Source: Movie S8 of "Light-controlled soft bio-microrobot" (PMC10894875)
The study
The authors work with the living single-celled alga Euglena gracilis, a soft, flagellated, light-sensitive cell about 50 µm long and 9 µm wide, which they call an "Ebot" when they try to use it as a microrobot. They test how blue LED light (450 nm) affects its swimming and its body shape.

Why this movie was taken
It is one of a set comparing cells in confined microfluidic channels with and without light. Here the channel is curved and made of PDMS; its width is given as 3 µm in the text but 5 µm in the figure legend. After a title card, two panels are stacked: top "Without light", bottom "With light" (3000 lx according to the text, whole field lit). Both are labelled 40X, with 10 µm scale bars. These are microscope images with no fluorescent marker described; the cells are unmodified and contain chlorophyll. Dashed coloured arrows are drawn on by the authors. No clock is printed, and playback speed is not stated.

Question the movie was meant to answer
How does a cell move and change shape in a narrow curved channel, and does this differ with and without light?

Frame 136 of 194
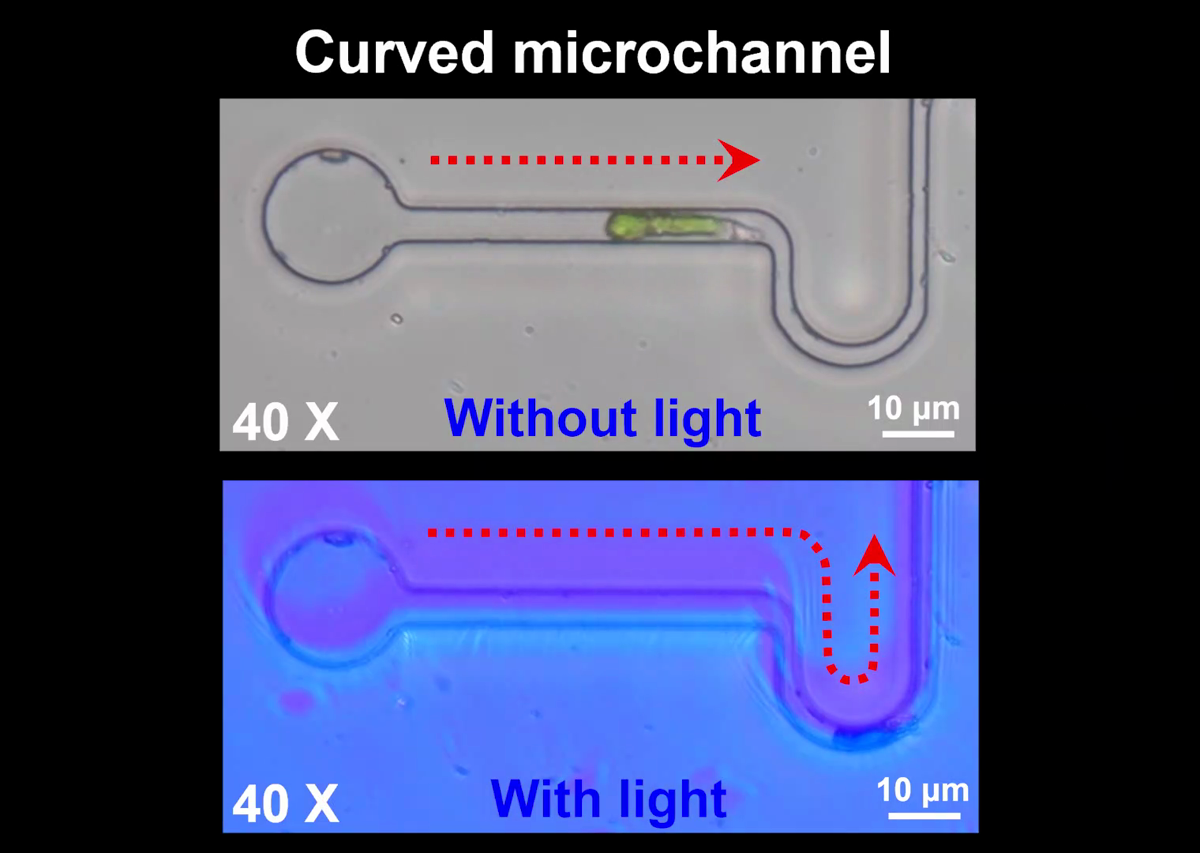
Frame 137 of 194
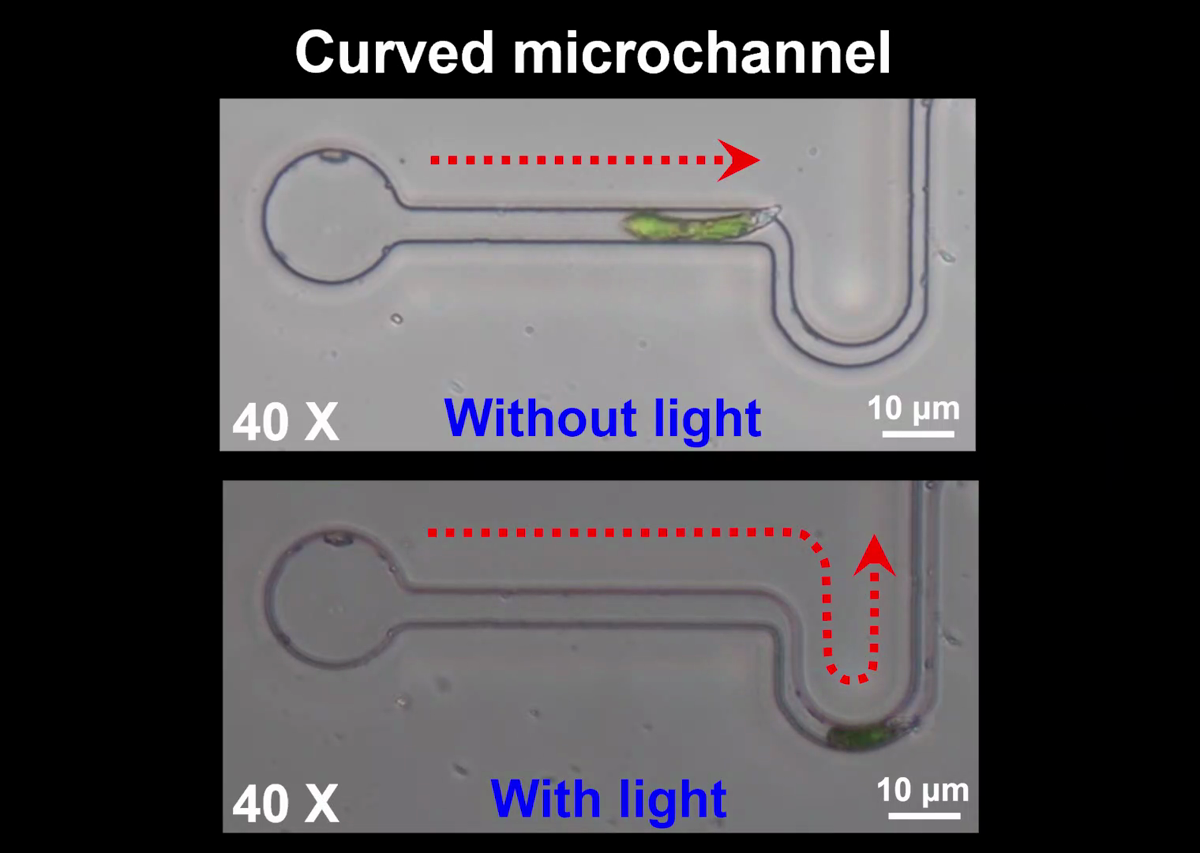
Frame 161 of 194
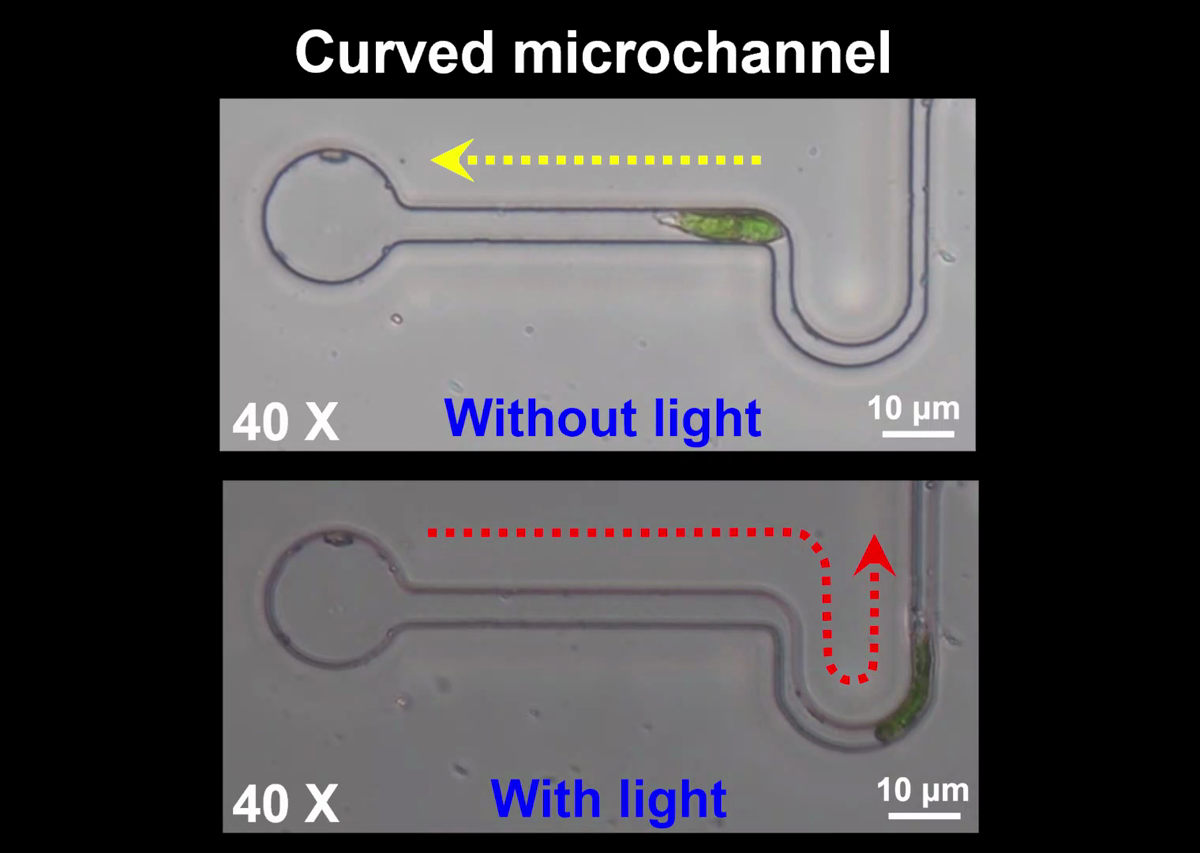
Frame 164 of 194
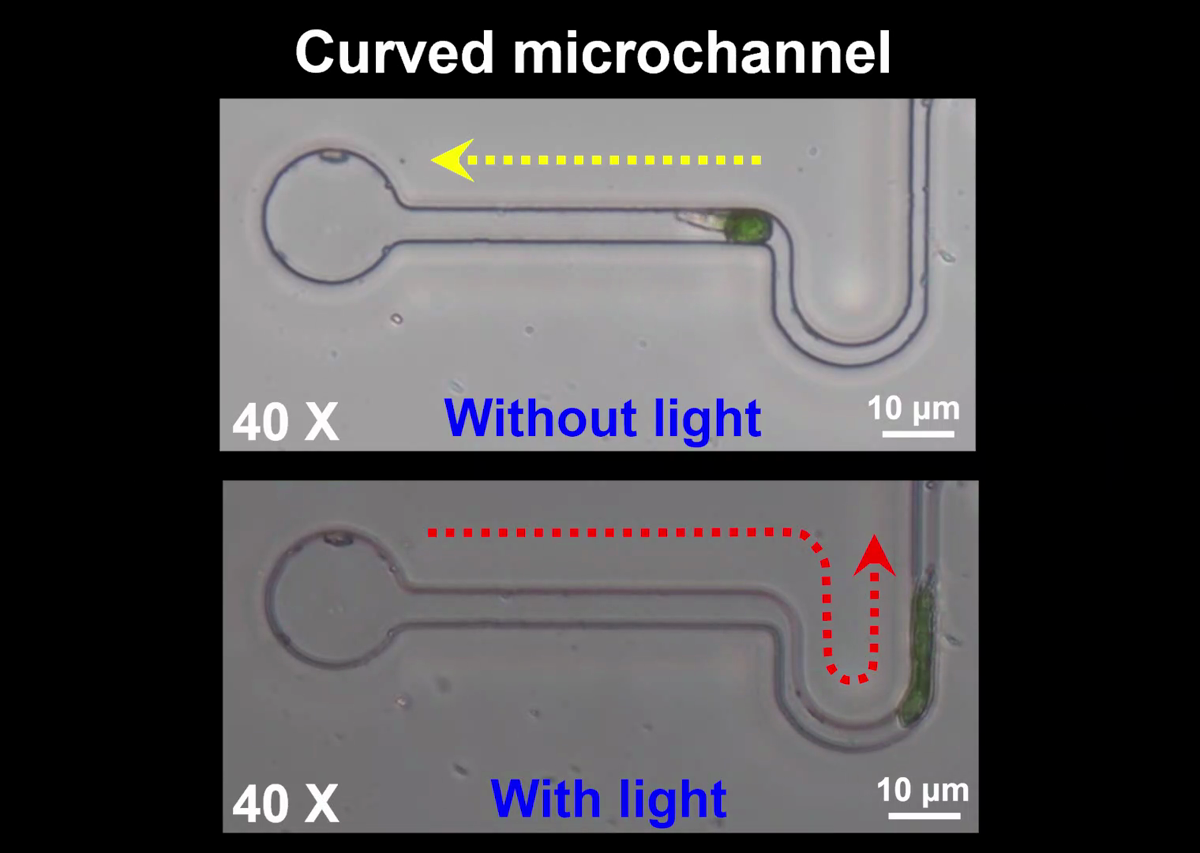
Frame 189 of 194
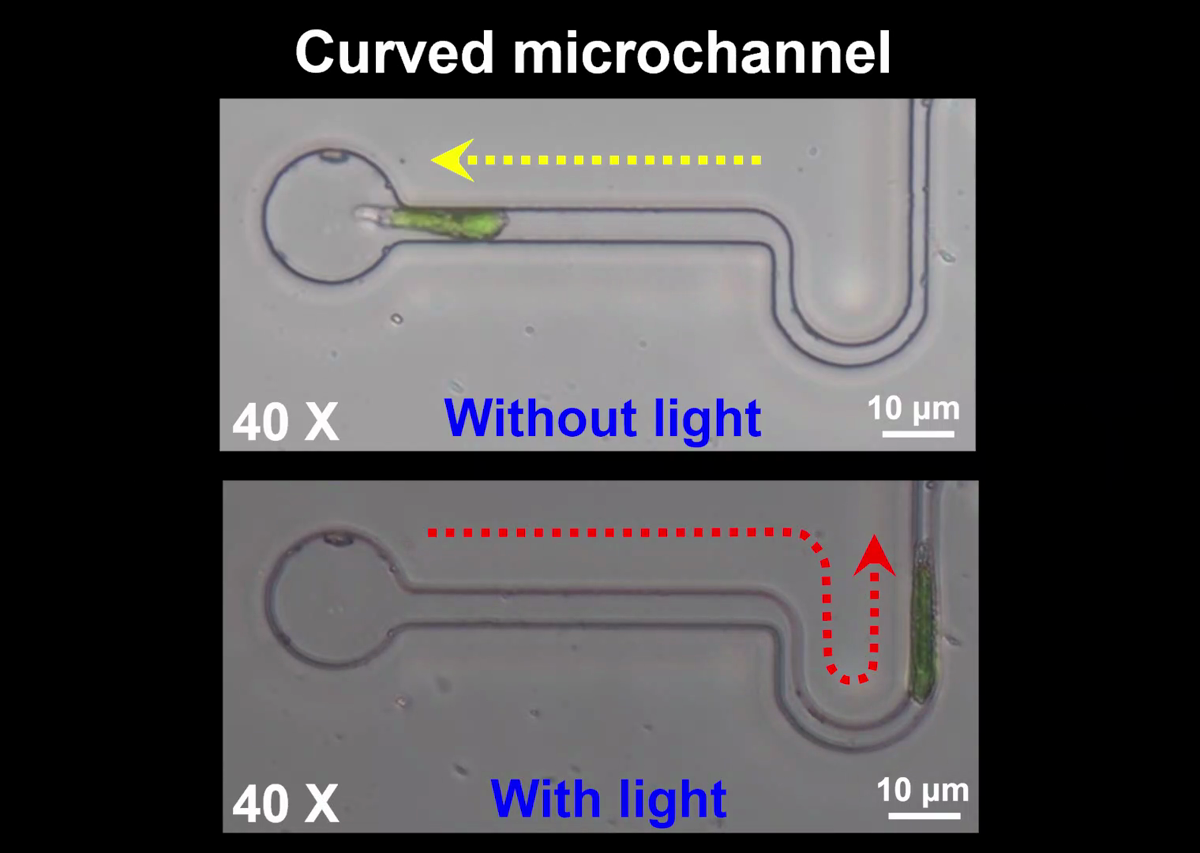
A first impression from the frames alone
A cell in a channel narrower than its length apparently turns end for end by rounding into a plug. Frames: the clear end leads toward the bend and folds over the wall outline (138-144). The cell becomes a plug about 9 µm long (149), and a clear end then emerges toward the chamber (155-161) and leads the whole return (182-189). Inference: compaction by metaboly let the cell swap its leading end in a dead end where a rigid swimmer could not turn. The rotation itself is not resolved, so a redistribution of chloroplasts within a cell that did not turn is still possible.

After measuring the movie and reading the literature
Euglena cell turns around inside tight channel
One soft swimming alga blocked at a bend in a narrow channel balled up into a short plug, after which its front end, marked by a reddish eyespot region, pointed back the way it came and led the cell out.

Two things this claim needs were not available: frames that resolve the rotation, and Figs. S11 and S12, whose images could not be opened. What follows is one cell measured and a second judged by eye.

Euglena swims with its flagellated, clear, eyespot-bearing end in front (established knowledge; Fig. 1b). The first reader saw the unlit cell of Movie S8 apparently turn at a bend, but could not exclude chloroplasts shifting inside a cell that stayed put.

The pixels favour a true turn. Before frame 146 the clear end faces the bend in 100 of 104 extended frames; from frame 150 it faces the chamber in 26 of 26. The reddest spot, resolved as an eyespot in frames 26-36, changes ends with it: 35 of 36 frames before, 18 of 18 after, though it is diffuse after the swap. The first reader's refutation, an eyespot staying at the corner end, is not what is seen. Background and device are steady, so a splice is unlikely. The change falls in frames 145-150, while the cell is a plug about 40% of its extended length.

In Movie S7 an unlit cell pushes an orange-marked end against a bead, rounds up in frames 117-119, and shows a clear end toward the exit from 120-121. Automatic measurement backs this only weakly: the red spot shifts, the green asymmetry does not, and the bead confuses the mask. No swap was seen in S6 or the lit panels of S7 and S8.

The mechanism is untested. Six of seven rounding events in S8 leave polarity unchanged, so rounding alone does not turn the cell. Projected area halves in the plug and the tip crosses the wall line beforehand, so the turn may use depth or a gap. Depth is not given in the passages read, and printed scales conflict, so it is not shown that a rigid swimmer could not turn here.

The paper already has the event: the S7 cell 'shrinked into a spherical shape after encountering the obstacle and turned back', and the S12 legend says 'Turning back after approaching the turning point'. Paramecium is known to fold or buckle and turn in channels narrower than its length. Left as new is the measured head-tail swap in one Euglena cell, and that most rounding events do not produce it. An earlier report on confined Euglena could not be reached.

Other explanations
1. Chloroplasts displaced, cell backs out unturned (about 4%). For: rotation not resolved, no flagellum seen, eyespot diffuse after the swap. Against: the red region changes ends with the clear tip (18 of 18 frames) and the clear end leads the exit.
2. Splice or different cell (about 4%). For: edited movie, arrow changes at frame 150. Against: position continuous, no background step or shift, and the clear tip is already shrinking at 145. S7 has an abrupt step at 149/150, after its swap.
3. A real turn, but through depth or a gap at the PDMS rather than in the channel's width (about 40%; a sub-case of the best explanation). For: tip crosses the wall line in 138-145, and in S7 97-100; plug thickens. Against: the plug lies between the walls in plan view, and the tip also crossed the wall in 24-38 without a swap.
4. Obstacle triggers the turn: cannot tell; two swaps, both at obstacles, and S8 events at 68 and 77 near the bend gave none.

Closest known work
Nearest for the event: PMC10894875 (source; opened as passages, figures and supplementary text): same cells, 'turned back' after becoming spherical. Left as new: a measured head-tail swap in one cell, and that 6 of its 7 rounding events do not swap.
Nearest other paper: PMC4541324 (opened, passages): Paramecium in PDMS channels narrower than its length buckles and reorients its anterior end. Same kind of confined turn; different organism, bending rather than balling up.
PMC4052044 (opened, passages): Paramecium in a dead-ended capillary; cites Smith 1908 and Day & Bentley 1911 for folding tightly and turning, and reports long backward swimming where too narrow to turn.
PMC6283989 (opened, passages): euglenoid movement suits constrained spaces; no turning passage found.
PMC11074283 (opened, passages): commentary on the source; no unlit turn found.
Not opened: a 2019 study of Euglena crawling under confinement, recalled from memory and not returned by two searches; it may contain this turn.

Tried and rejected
First segmentation background contained the parked cell and gave false right ends; rebuilt from cell-free frames. Automatic S7 measurements: green asymmetry did not flip and the red marker moved only weakly; the bead is merged with the mask, so S7 rests on inspection. Some S5 and S6 crops missed the cell; whole-frame views used. Seconds rejected: no clock, and 450 s in Fig. 3i is the lit cell. Absolute size rejected: bars conflict. Supplement page view failed.

